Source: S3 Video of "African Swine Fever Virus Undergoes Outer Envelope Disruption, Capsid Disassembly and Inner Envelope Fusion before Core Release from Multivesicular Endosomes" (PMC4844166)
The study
The authors use flow cytometry, entry inhibitors, fluorescence and electron microscopy to examine how purified extracellular ASFV, a large DNA virus of pigs with several layers, is taken up and transported in swine macrophages and in monkey kidney cell lines.

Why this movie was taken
It is part of the live imaging of incoming virus and endocytic compartments. COS-1 cells (African green monkey kidney) transiently express Rab7-GFP (green), a marker of late endocytic vesicles. Virus particles were labelled with the lipophilic dye DiD (red), adsorbed to the cells for 30 min at 4°C, and imaged by time-lapse fluorescence on an inverted microscope at about 30 min post-infection. Single merged panel; 8 frames, with a printed clock running from 0 to about 1 min 53 s (roughly 16 s apart if evenly spaced). Scale bar 10 µm. Blue arrowheads, where present, were added by the authors to point out particles of interest.

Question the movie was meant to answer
At this time after infection, where are the virus particles relative to Rab7-labelled vesicles, and does this change over time?

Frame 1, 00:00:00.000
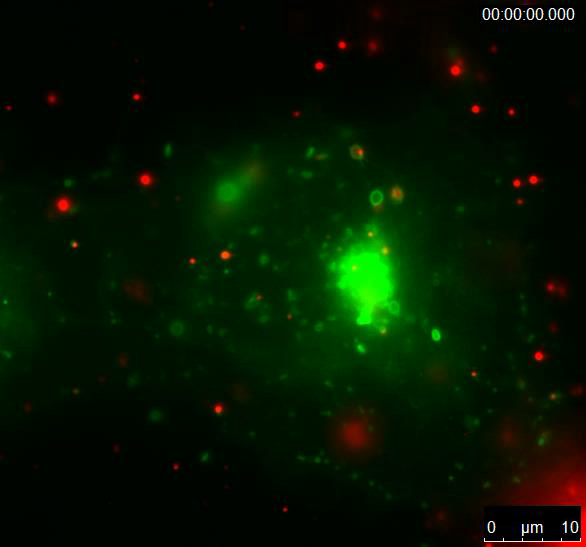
This COS-1 cell is sorting its endocytic cargo while African swine fever virus, roughly 200 nm across and wrapped in membranes and a protein capsid, travels inward. In mammalian cells generally, endocytosed cargo passes through early endosomes that exchange Rab5 for Rab7. Rab7 on the cytosolic face then recruits motor adaptors and tethers, which carry the acidifying vesicles along microtubules toward the nucleus and promote fusion with lysosomes. For ASFV, that acidic lumen is thought to help strip the outer layers before the inner envelope fuses. The movie asks whether particles sit in this compartment at about 30 min, and whether they stay there.

Rab7-GFP is densely concentrated in one cluster, probably perinuclear late endosomes and lysosomes near the microtubule-organizing centre, with smaller vesicles scattered outward. Some are enlarged to 1–2 µm, so their limiting membrane resolves as a ring. One ring above the cluster holds a DiD-labelled particle against its inner edge, and a neighbour also contains DiD, consistent with virus inside late endosomes. Several DiD spots overlap the cluster's margin, though widefield blur cannot separate enclosed from stacked. Most particles still lack Rab7, and are probably surface-bound, in earlier endosomes, or stuck to the glass. DiD reports lipid, so it cannot show whether capsids remain intact.

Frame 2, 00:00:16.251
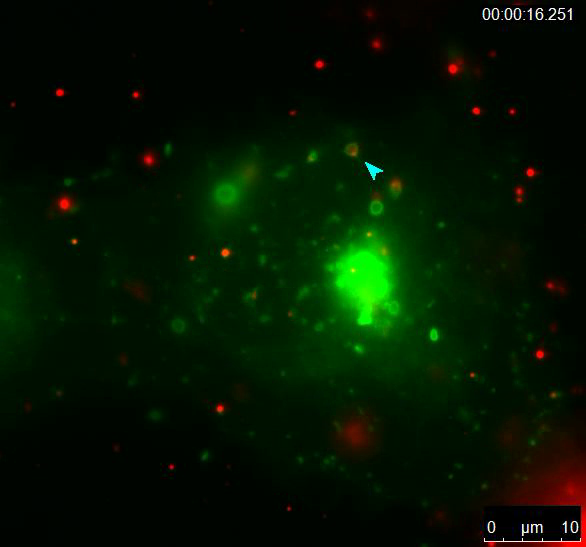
The Rab7 endosome marked by the authors keeps its viral cargo while it moves: over 16 s it shifts by about 0.6 µm, and DiD goes with it. Shared displacement makes chance overlap less likely and strengthens the case for enclosed virus. Within the ring, the sharp DiD spot at one edge has become dimmer and more central. The particle may have tumbled in the lumen or left focus, so this is not evidence of uncoating.

Nearby endosomes move independently. The brightest ring travels roughly 1 µm toward the Rab7 cluster, while the DiD-containing neighbour shifts about 0.6 µm outward. Opposite directions rule out simple stage drift and fit the bidirectional dynein and kinesin transport known for late endosomes, though 16 s sampling hides individual runs. A faint, ring-sized DiD patch lay ahead of this ring at 0 s, almost exactly where the ring has now arrived, and now trails it by 1 µm on the outer side. It could be a separate compartment passing the other way, or the ring's own cargo if DiD was captured some seconds after Rab7. Farther out, a small Rab7 vesicle now overlaps a fainter Rab7 body with DiD that lay beside it, by docking or by crossing in projection. Most Rab7-negative particles remain so.

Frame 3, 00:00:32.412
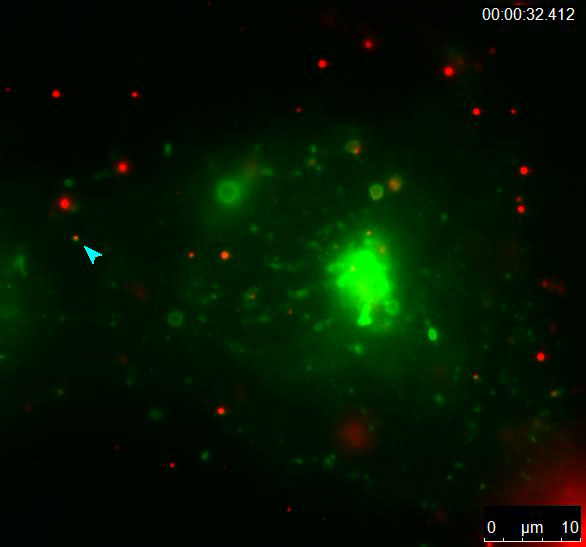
Rab7 late endosomes keep carrying DiD-labelled virus while their transport reverses. The ring that had run toward the Rab7 cluster now lies about 1.7 µm back outward, with the faint DiD patch inside it. Dynein and kinesin probably compete on such endosomes. The patch has kept its ring-like size and roughly its total brightness since 0 s, and both times it was displaced it lay in the direction the ring then went. The ring therefore probably carried this cargo all along, with DiD captured after Rab7 so that motion pulled the two apart. Capture of a separate compartment is not excluded but is not needed.

The endosome marked earlier still holds its DiD, again a sharp spot at one edge, so the earlier dimming was probably tumbling or defocus, with the dye still inside.

The authors now mark a small particle far from the cluster that carries Rab7 and DiD together, as it did 16 s ago, and shifts by only about 0.3 µm. Late-endosomal identity is therefore not confined to the perinuclear region. Nearby, a large Rab7-negative particle jumps almost 3 µm away from the cluster, by diffusion at the surface or transport in another compartment.

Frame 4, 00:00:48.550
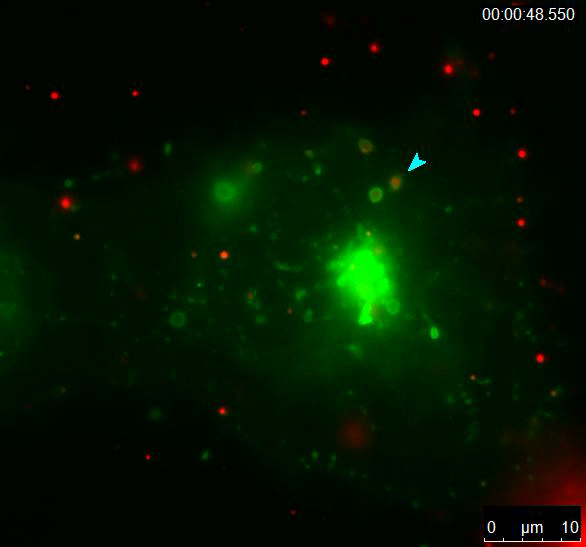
Rab7 late endosomes retain their viral cargo whether they travel or pause. The authors now mark the DiD-containing neighbour, which barely moves over 16 s while its DiD continues to fill much of the vesicle within a faint Rab7 rim. The Rab7 ring beside it also nearly stalls. The endosome marked earlier instead moves about 1.3 µm, taking its DiD along. Such stop-and-go motion is probably motor engagement alternating with tethering. In this moving endosome the DiD spot has dulled again. A spot that fades, returns and fades fits tumbling or defocus, while the endosome's total DiD, down by about a third since 0 s, has fallen about as much as particles outside the cell, as expected from bleaching. Dye release is not needed to explain it.

The peripheral Rab7-positive particle keeps both labels and hardly moves.

The large Rab7-negative particle comes back inward by about 1.3 µm and blurs, which weakens sustained directed transport as the explanation. Others toward the cell's margins shift 1–3 µm in differing directions. A free 200 nm particle should wander farther in 16 s, so these are probably loosely held at the surface.

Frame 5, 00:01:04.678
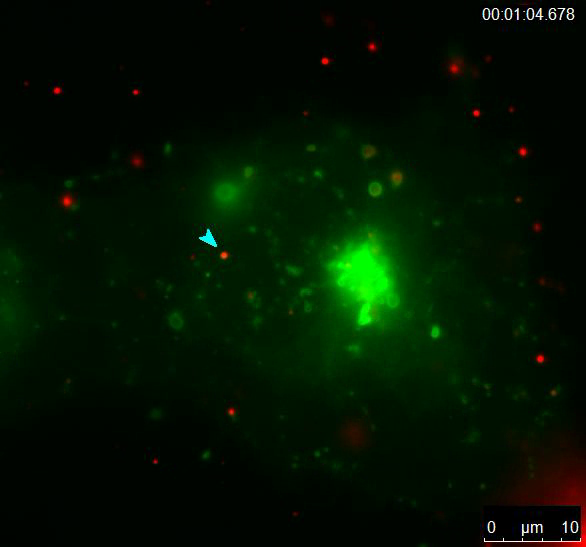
Virus appears to occupy Rab7 compartments of different sizes and mobility. The particle now marked, away from the main cluster, stays put over 16 s and carries weak Rab7-GFP beneath strong DiD. Equally bright particles outside the cell carry much less of that signal, so dye bleed-through is unlikely to explain it, and the GFP is a compact spot standing clear of the surrounding cytoplasm. No rim resolves around it, so it probably sits in a small, tight late endosome that is tethered.

The enlarged endosomes still move independently while retaining DiD: the first one marked comes about 0.7 µm toward the cluster, whereas its neighbour and the adjacent ring go roughly half a micrometre outward. In the neighbour, DiD again sits toward its outer side, with Rab7 clearer opposite, as it did at 16 s. Cargo shifting inside the lumen could do this, but so could DiD being captured after Rab7 on an endosome that is drifting outward. The ring's faint luminal DiD travels with it, favouring enclosure over chance overlap.

Two small double-labelled spots near the periphery vanish from their former positions, probably through defocus or transport; 16 s sampling cannot show which.

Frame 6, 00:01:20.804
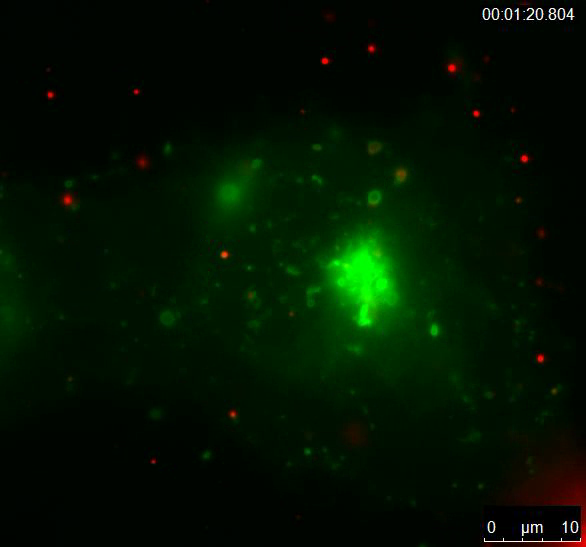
Rab7 late endosomes keep shuttling near the cluster while the more peripheral Rab7-associated particle stays parked. The ring reverses again, moving about 0.9 µm toward the cluster, while the first endosome marked turns outward by about 0.7 µm and its neighbour edges outward. All three still carry DiD, consistent with virus retained inside while opposing motors compete.

In the ring, the DiD patch is now displaced about 0.6 µm toward the cluster instead of filling the lumen. The ring's DiD was similarly displaced at 0 and 16 s, each time in the direction the ring then travelled, so DiD captured after Rab7 on a moving endosome is the likelier cause. Cargo settling against the membrane is possible, but this is not evidence of escape.

The particle marked 16 s ago scarcely moves and keeps its weak Rab7-GFP, favouring stable association over a vesicle passing by. A DiD-free ring elsewhere also travels about 0.9 µm, so movement does not require visible viral cargo.

One small Rab7 vesicle becomes a curved profile, perhaps a tubule or two touching vesicles. Most outer particles remain Rab7-negative.

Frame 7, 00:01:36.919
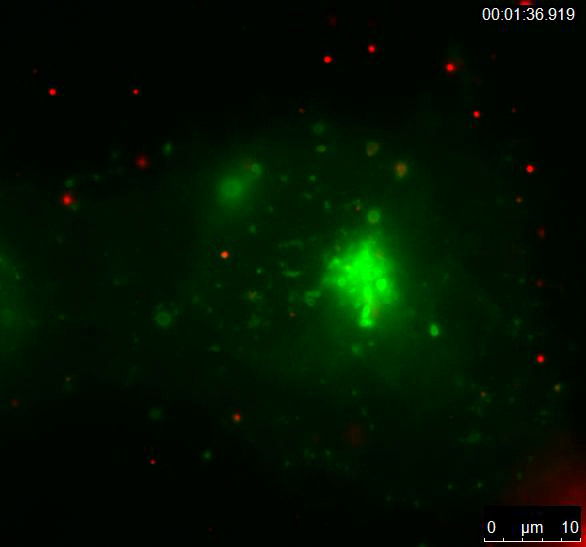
The virus-bearing Rab7 endosome nearest the cluster makes its longest inward step of the movie so far: it covers about 1.9 µm and reaches the cluster's margin. The same heading over two intervals suggests that dynein is prevailing for now. It still has a separate round profile, so contact or fusion with clustered endosomes is not shown. The ring has gone where its DiD patch was displaced 16 s ago, and the faint DiD now lies largely within it again. That fits a delay between the two channels on a moving endosome, rather than virus escaping or settling at the rim.

The other two enlarged DiD-containing endosomes move only about 0.3 and 0.6 µm, the neighbour still outward, and the Rab7-associated particle farther out stays parked. Proximity therefore does not make all carriers converge.

Beside the arriving endosome, a faint DiD spot with adjacent Rab7 appears. It may be one seen earlier at the cluster's edge, but the sampling is too sparse to link them. Nearby, thin elongated Rab7 profiles may be tubules or vesicles moving during exposure. Most outer particles remain Rab7-negative.

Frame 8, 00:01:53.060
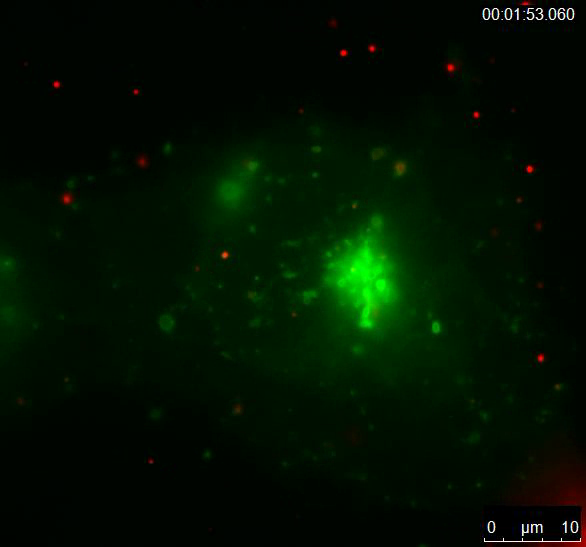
The virus-bearing Rab7 endosome keeps heading into the perinuclear cluster but slows, covering about 0.6–0.8 µm after 1.9 µm in the previous interval. Crowding or tethering by other late endosomes may explain the slowing. It now blurs against the cluster and its faint DiD is hard to see. Bleaching, which has cost particles outside the cell about half their DiD since 0 s, together with defocus and the cluster's glare, can account for that, so neither fusion nor virus release is shown.

Of the other two enlarged carriers, the first one marked moves about 0.8 µm, partly toward the cluster, with only weak DiD left, while the neighbour nearly stalls and keeps clear DiD. The parked Rab7-associated particle stays put. The faint DiD spot beside the arriving endosome sharpens and still abuts Rab7, favouring real association.

Over nearly two minutes, some virus thus remains with Rab7 endosomes that stop, start and reverse. Most outer particles remain Rab7-negative, one shifting about 1.8 µm, consistent with asynchronous entry or particles that never entered.

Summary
Endocytosed ASFV is thought to ride in acidifying Rab7 late endosomes, carried along microtubules by opposing dynein and kinesin; motors, acidification and uncoating are not seen here. At 0 s, this cell has a dense, probably perinuclear, Rab7 cluster and scattered vesicles, and two enlarged endosomes hold DiD-labelled virus. By 16 s the first marked endosome moves with its cargo. A bright Rab7 ring runs inward by 16 s, reverses outward by 32 s, turns inward again by 80 s, and reaches the cluster margin by 97–113 s. A ring-sized DiD patch overlaps it at 32–64 s and lies beside it when it moves fast, probably because DiD was captured after Rab7. The first endosome wanders without approaching steadily, while its neighbour ends nearly 3 µm farther out than it began. A particle with weak Rab7 stays parked throughout, and a small double-labelled spot near the cell's edge also persists. Late endosomes thus move independently, and cargo neither makes them converge nor is needed for movement. Most outer particles remain Rab7-negative. DiD fades across the field by about half, so late dimming is largely bleaching.

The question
The movie answers partly. At about 30 min, a minority of particles lie with Rab7. Enclosure is best supported in the enlarged endosomes, where Rab7 surrounds DiD at 0, 32 and 64 s and both signals move together. The parked particle keeps weak Rab7 through 113 s, but no rim resolves. Most visible particles lack Rab7, though many may be outside the cell. Individual positions change, but no clear capture, release or population shift toward or away from Rab7 appears. One cell, eight frames, widefield blur, bleaching and a probable delay between channels leave the fraction enclosed and the capsid state unresolved.

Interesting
1. The first marked endosome's DiD changes from a compact spot over a diffuse fill (0–32 s) to a weak, diffuse signal (80–113 s). Its total DiD falls to about a fifth, while its neighbour and outer particles keep about half. Its Rab7 rim also dims by half, so defocus on top of bleaching is the simpler explanation. Outer-envelope disruption spreading the dye remains possible, with low confidence. Test with fast confocal stacks, capsid plus lipid labels, and bafilomycin.

2. The Rab7 ring looks as if it acquires virus between 16 and 32 s, but probably does not. The DiD patch keeps its size and total brightness over 0–32 s. When displaced at 0, 16 and 80 s, it points the way the ring then moves, as expected if one endosome were imaged in two channels in sequence. Moderate confidence, since a second compartment crossing in projection is not excluded. Test with simultaneous two-colour imaging.

3. Virus-bearing carriers differ in transport: the ring goes inward, the neighbour net outward, and one particle stays parked. They may differ in motor adaptors or tethers. The differences are clear, the cause speculative. Test by tracking many carriers with RILP, ORP1L or FYCO1 markers, and with dynein inhibition or nocodazole.

